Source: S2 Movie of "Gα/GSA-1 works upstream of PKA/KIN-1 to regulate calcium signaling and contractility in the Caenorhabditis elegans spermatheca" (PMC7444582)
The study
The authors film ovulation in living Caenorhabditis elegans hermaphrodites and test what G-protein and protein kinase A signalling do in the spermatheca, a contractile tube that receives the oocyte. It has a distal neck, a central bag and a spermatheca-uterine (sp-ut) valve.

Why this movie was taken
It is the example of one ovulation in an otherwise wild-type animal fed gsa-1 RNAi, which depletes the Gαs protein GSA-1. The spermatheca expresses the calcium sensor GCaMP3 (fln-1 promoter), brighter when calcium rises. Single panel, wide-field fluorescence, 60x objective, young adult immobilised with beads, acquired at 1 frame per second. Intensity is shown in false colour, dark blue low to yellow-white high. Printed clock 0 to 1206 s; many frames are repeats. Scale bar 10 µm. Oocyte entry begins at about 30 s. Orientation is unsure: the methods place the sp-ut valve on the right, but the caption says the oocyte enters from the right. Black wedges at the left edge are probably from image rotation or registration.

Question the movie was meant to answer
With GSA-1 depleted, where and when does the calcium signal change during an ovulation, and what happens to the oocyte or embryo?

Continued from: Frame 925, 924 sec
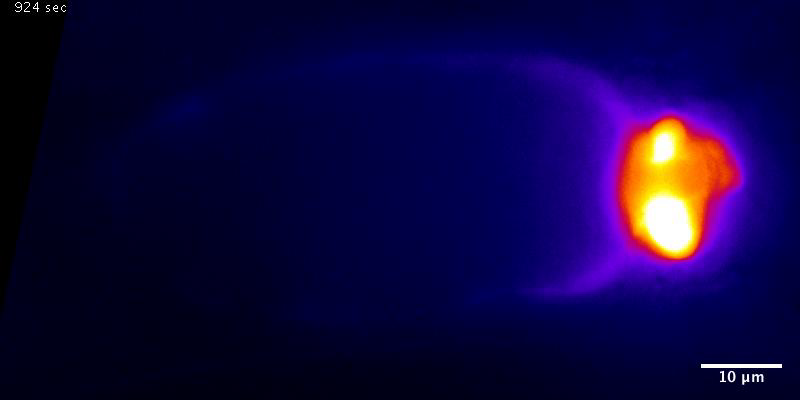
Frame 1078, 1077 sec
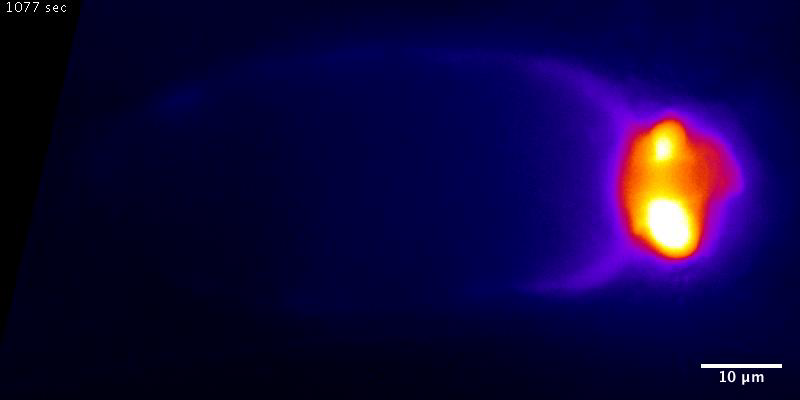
The proximal tissue of the GSA-1-depleted spermatheca resumes its slow decline after a further pause. GCaMP3 in the core stays nearly steady until about 1026 s. The upper saturated patch then shrinks to a small spot by 1077 s, and the lower patch loses about a quarter of its area. The lower cells' slight gain before 924 s was therefore temporary. The corner body fades most, dimming gradually at first and more clearly after 1026 s, as its texture softens. The dark surroundings also dim by a few percent after 1026 s, so illumination, focus or a slight rotation adds to the fade, but the mass loses more than they do, so pumping probably outpaces calcium release again. The rim still gives brief pulses, though less regularly.

The falling calcium still brings no visible valve opening. The bag cells remain faint and wave-free, and the enclosed space keeps its length, so more than 17 minutes after entry began the oocyte or embryo still appears to be retained. That is well beyond the 3 to 5 minutes of a wild-type stay [PMC7340503], which strengthens the case for an exit failure in this animal, although the movie cannot say whether the bag or valve is at fault.

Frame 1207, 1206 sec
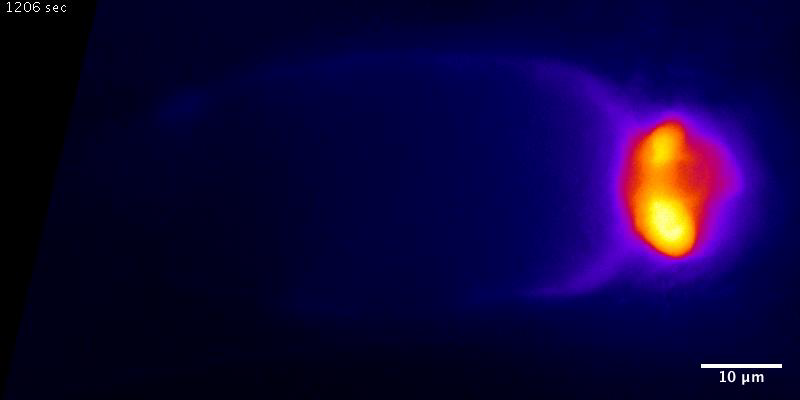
The proximal tissue of the GSA-1-depleted spermatheca finally comes off its calcium plateau, while the oocyte or embryo still appears to be retained almost 20 minutes after entry began. GCaMP3 in the upper core drops below the display ceiling by about 1098 s. The lower core shrinks unevenly, regains a little by 1164 s, then falls below the ceiling by about 1185 s and stays there. The corner body keeps fading and is now dimmer than before entry, whereas the core still appears above its pre-entry level. Pumping probably exceeds calcium release across the mass, but the surroundings also lose roughly a tenth of their signal over this interval, so bleaching, illumination or focus exaggerates the fall and may explain the quick late step.

The decline again brings no visible opening or exit. The bag stays faint and wave-free, and the enclosed space keeps its length. In this animal, entry thus evoked prolonged proximal calcium, with small local pulses but no visible bag pulses or expulsion. The study's wild-type movie shows the opposite: a brief first transient, rising bag pulses and exit in about five minutes. In other work, over 95% of spermathecae were occupied after gsa-1 RNAi, against about 20% in controls [PMC12645292], so retention is typical of the depletion. This fits a need for Gαs signalling in bag calcium and coordinated exit, but a closed valve and a weak bag remain indistinguishable here.

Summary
The spermatheca takes in an oocyte, encloses it for fertilisation, then normally squeezes it through the sp-ut valve, using calcium to drive actomyosin. In this GSA-1-depleted animal, the empty tissue showed only moderate, slowly falling GCaMP3 at first. From about 18 to 36 s the distal cells were drawn out into a thin sheet around the unlabelled oocyte. At 39 s the compact proximal tissue, probably the valve plus neighbouring bag cells, fired a strong transient, filling most of the mass by 42 s. By 273 s the faint bag outlined a space about 60 µm long.

Proximal GCaMP3 stayed at the display ceiling for minutes, narrowed slowly, declined from about 675 s, held level from about 771 to 1026 s, and fell below the ceiling by about 1185 s. Part of these late falls was shared by the whole field. Small, brief pulses of the proximal rim recurred about every 24 s, strongest on the side facing away from the oocyte. The bag showed no travelling wave or squeeze, and the enclosed space kept its length, so the oocyte or embryo was apparently retained to 1206 s.

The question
Largely answered for this animal. Calcium rises during entry, at the proximal end (39 and 42 s), and stays high there for most of the movie (273 and 639 s), easing by 1206 s but remaining above its pre-entry level in the core. The enclosing bag shows no visible pulses, and the oocyte or embryo appears retained in every frame from 273 to 1206 s, although the occupant is unlabelled and fertilisation cannot be seen.

The study's wild-type movie differs on each point: its first proximal transient mostly fades within about 30 s, its bag brightens from the distal end within a minute, and the embryo leaves about five minutes after entry. The silence of the bag is therefore probably real, although weak pulses in thin cells could be lost near the bottom of the display and saturation hides the proximal core. Each movie is one animal, but retention is typical: over 95% of spermathecae were occupied after gsa-1 RNAi in other work, against about 20% in controls [PMC12645292]. What this movie cannot do is separate a weak bag from a closed valve.

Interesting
1. The proximal transient appears about 15 s after the distal tissue starts to stretch clearly, when the sheet is already largely drawn out, and the wild-type delay is similar. GSA-1 therefore seems dispensable for starting this response but needed to end it or to pass activity to the bag. The delay is clear; its cause, perhaps a threshold of stretch, is a guess. Label the oocyte membrane, measure strain against calcium, and compare slow and fast entries.

2. The proximal rim brightens for 3 to 6 s about every 24 s throughout the plateau, and similar brief events occur at 6 and 33 s, before the main transient. The kin-1(RNAi) movie, with PKA depleted, shows brief brightenings at the same end too. The rhythm is clear; whether it is calcium in valve or uterine cells, or a rhythmic change of focus, is not. Use a valve marker and a calcium-insensitive reference, and see whether the rhythm survives IP3-receptor depletion.

3. Proximal calcium declines unevenly: the lower core outlasts the upper core, and the corner body keeps fading from 771 to 924 s while the surroundings stay level. Cells may differ in release or pumping, yet the mass shows no opening as calcium falls. The valve may hold tone, perhaps through Rho signalling, or lack an expelling push from the bag. This is speculative. Use unsaturated, ratiometric imaging with myosin and actin markers, or ablate valve cells by laser to see whether the embryo leaves.

